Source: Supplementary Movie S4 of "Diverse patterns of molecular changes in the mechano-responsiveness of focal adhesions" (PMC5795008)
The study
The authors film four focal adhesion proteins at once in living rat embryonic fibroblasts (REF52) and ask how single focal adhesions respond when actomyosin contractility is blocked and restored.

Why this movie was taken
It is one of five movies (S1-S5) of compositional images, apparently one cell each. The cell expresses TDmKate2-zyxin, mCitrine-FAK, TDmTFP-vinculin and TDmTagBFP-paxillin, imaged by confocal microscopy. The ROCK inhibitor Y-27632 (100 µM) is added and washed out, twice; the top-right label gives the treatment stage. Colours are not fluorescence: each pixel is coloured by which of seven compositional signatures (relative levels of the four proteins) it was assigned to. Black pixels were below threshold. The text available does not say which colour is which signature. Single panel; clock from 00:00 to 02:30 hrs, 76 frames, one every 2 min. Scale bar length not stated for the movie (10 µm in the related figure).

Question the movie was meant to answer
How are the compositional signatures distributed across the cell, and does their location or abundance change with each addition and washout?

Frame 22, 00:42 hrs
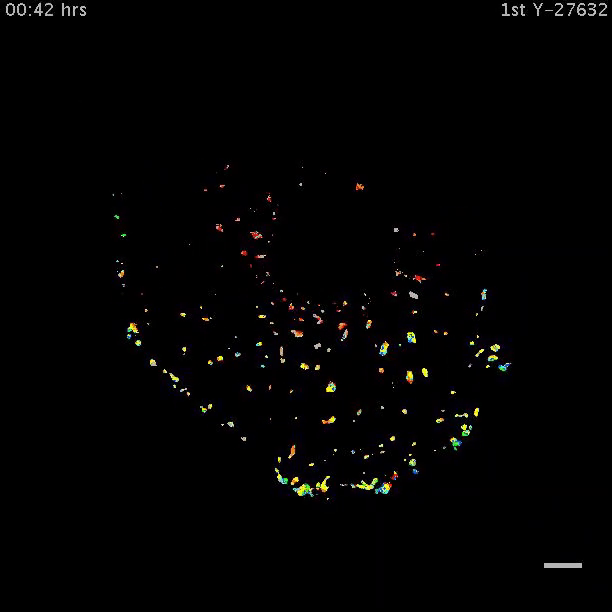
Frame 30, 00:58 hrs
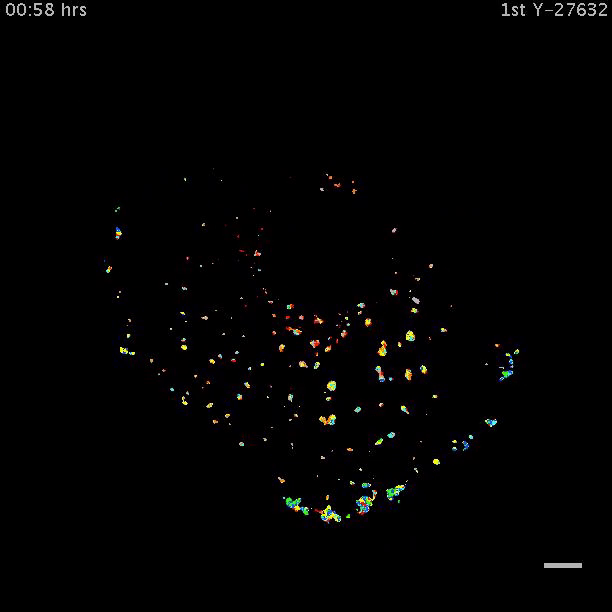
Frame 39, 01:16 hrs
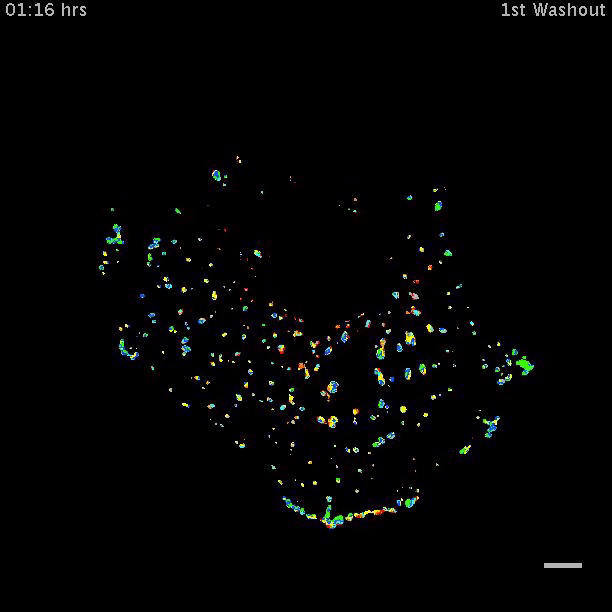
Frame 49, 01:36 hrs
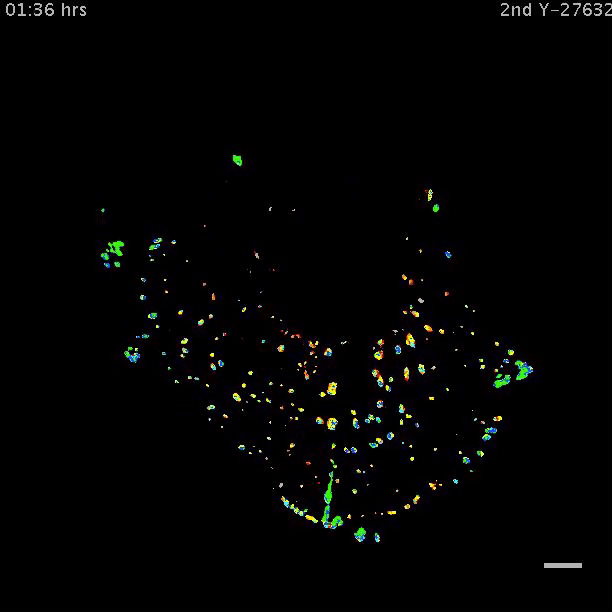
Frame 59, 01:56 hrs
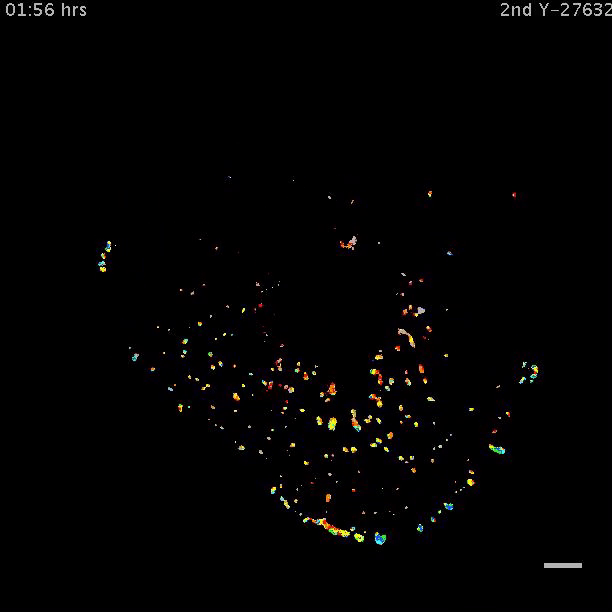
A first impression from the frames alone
Edge-parallel adhesions take the concavity/inhibitor-associated signatures while inward-pointing ones at the same edge take the contractility-linked signature, with or without drug. Seen: part of the lower edge carries the concavity-type signature at 00:38 under drug. One half of the edge-parallel band carries it at 01:04-01:20 during washout, and the other half at 01:46-02:00 under the second block. A flank adhesion lying along the edge gains it at 02:24-02:30 during washout. Inward-pointing streaks at this margin (00:04-00:34, 01:16-01:38, 02:24-02:30) instead carry the contractility-linked signature. At 01:16-01:24 both compositions coexist side by side on one band. Both band halves break up or shrink soon after acquiring the concavity signature. Inference: composition may report force direction or fibre engagement locally, or an edge adhesion about to disassemble, more than global ROCK activity. The notes record band heterogeneity but not this link to orientation and fate.

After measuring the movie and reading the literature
Edge-parallel adhesions slightly zyxin-poor, mainly during recovery
A few bands lying along the cell edge are briefly poor in the tension-linked protein zyxin beside zyxin-rich inward-pointing streaks; over five cells the link with orientation is absent in the raw data, weak after matching for size and age, and strongest while contractility recovers, and the streaks lose their zyxin signature under the drug.

A reader saw adhesions lying along the lower edge of this cell turn red/orange while inward-pointing streaks there stay green, and proposed that composition reports force direction or coming disassembly rather than global ROCK activity. Green is rich in zyxin, the tension-associated protein; red/orange is poor in it.

What could not be tested comes first: no traction, actin or raw channels accompany these movies, so force direction and matching for intensity are out of reach. Two testable parts fail. All three inward streaks lose their green under the drug; the central one goes from 80% green to none, becoming 52% red/orange. And zyxin-poor edge adhesions do not consistently vanish sooner.

The pictures are real at three of four named sites. The right half of the band is about 19-31% red/orange at frames 33-42, in the first washout; the left half reaches 41% in the second block; the flank goes from none to about a quarter beside a green streak. The 00:38 site is barely above its background. All are mixtures.

Orientation gives a mixed answer. Unmatched, it predicts nothing in five cells (0.005, -0.05 to 0.07), though a planted effect is recovered. Matched for size, edge distance, age and elongation, parallel adhesions hold slightly less zyxin-rich signature (partial r -0.12 and -0.155 in two segmentations). For red/orange the link is clear only in the first washout (+0.17, +0.21), absent in the first block and unclear in the second cycle. This movie itself gives 0.00 or -0.24 depending on segmentation, and merging small adhesions into large rows could inflate the matched effect.

Vivid bands recur in S3 under drug, rearranging between two-minute frames, and in S1 during washout. They may be new rows, folds or ruffles; that is inferred. FAK, vinculin and paxillin show strong cytoplasmic signal near the nucleus in the paper's single-channel images, and a pixel passes if any channel is bright, so thick cytoplasm could mimic a zyxin-poor adhesion.

The paper reports peripheral/central and size differences but, in what I read, not orientation. Zyxin leaving first under Y-27632 is known, as is weaker zyxin binding in edge-parallel than in outer pointing adhesions. What is left is a weak trend, strongest in one recovery phase, and a few episodes in three cells: a plausible extension of known biology, not a new rule.

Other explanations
1) Local force direction or fibre engagement sets composition (about 15%). For: side-by-side differences in washout; matched relation; all 32 of 32 fully hot long objects with extreme orientation are parallel (32/346 parallel, 3/68 oblique, 0/24 inward). Against: those 32 come from few episodes in 3 cells and 0/24 is compatible with 9%; no relation in block 1; cause not measured.

2) Non-adhesion cytoplasm or acquisition artefact colours the bands (about 20% as main cause). For: in Fig. S4 and Fig. 1B, FAK, vinculin and paxillin show strong perinuclear/cytoplasmic signal; in S4 zyxin shows it much less, so thick cytoplasm or a ruffle can read as zyxin-poor. A pixel passes if any channel is bright, and channels were sequential. S3 frame 29 shows layered colours over one band. Against: bead correction; the hot-green offset has no fixed sign; S4's right band is nearly stationary for many frames.

3) Zyxin-poor state marks disassembly (about 5%). Zyxin leaves first under drug, but survival is inconsistent. Hot long objects tend to be younger, not older (mean age index 4.8 versus 6.9; n 40 versus 97 object-frames), fitting new structures better.

4) Video compression colour mixing: blurs edges only; red areas span many pixels.

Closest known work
PMC6639384 (opened), the nearest: FRAP in U2OS cells, pointing versus edge-parallel adhesions. Zyxin and VASP have a more than twofold higher on-rate and larger bound fraction in outer pointing adhesions; paxillin and vinculin do not differ with orientation alone. Same: less zyxin binding when parallel. Differs: dynamics, not composition; no ROCK cycle.

PMC3767655 (opened): under Y-27632 zyxin and VASP leave first (tau 7-8 min), FAK and vinculin late; peripheral adhesions under drug largely lack VASP and zyxin. Differs: no orientation.

PMC5795008 (source, opened).

PMC4982658, PMC8112686: search openings only.

Left as new: a weak, washout-weighted orientation trend in four-protein composition in REF52 cells, and a few vivid edge bands.

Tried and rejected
My first verdict, "orientation has no effect", was withdrawn after size/age matching. First cell mask failed, fixed. Two segmentations, length subsets, planted control. Long objects unmatched: S4 alone hot +0.28, A -0.24; other cells -0.08 to +0.07 for hot. Red-green offsets for channel shift: variable sign, inconclusive. No frozen frames. One crash. Limits: outline inferred from adhesions; same adhesion recurs over frames (spatial-block bootstrap, but only five cells); several stages, cells and classes tested without multiplicity correction; matched test drops the first 8 frames; nearest-colour classes from compressed video; intensity unavailable.

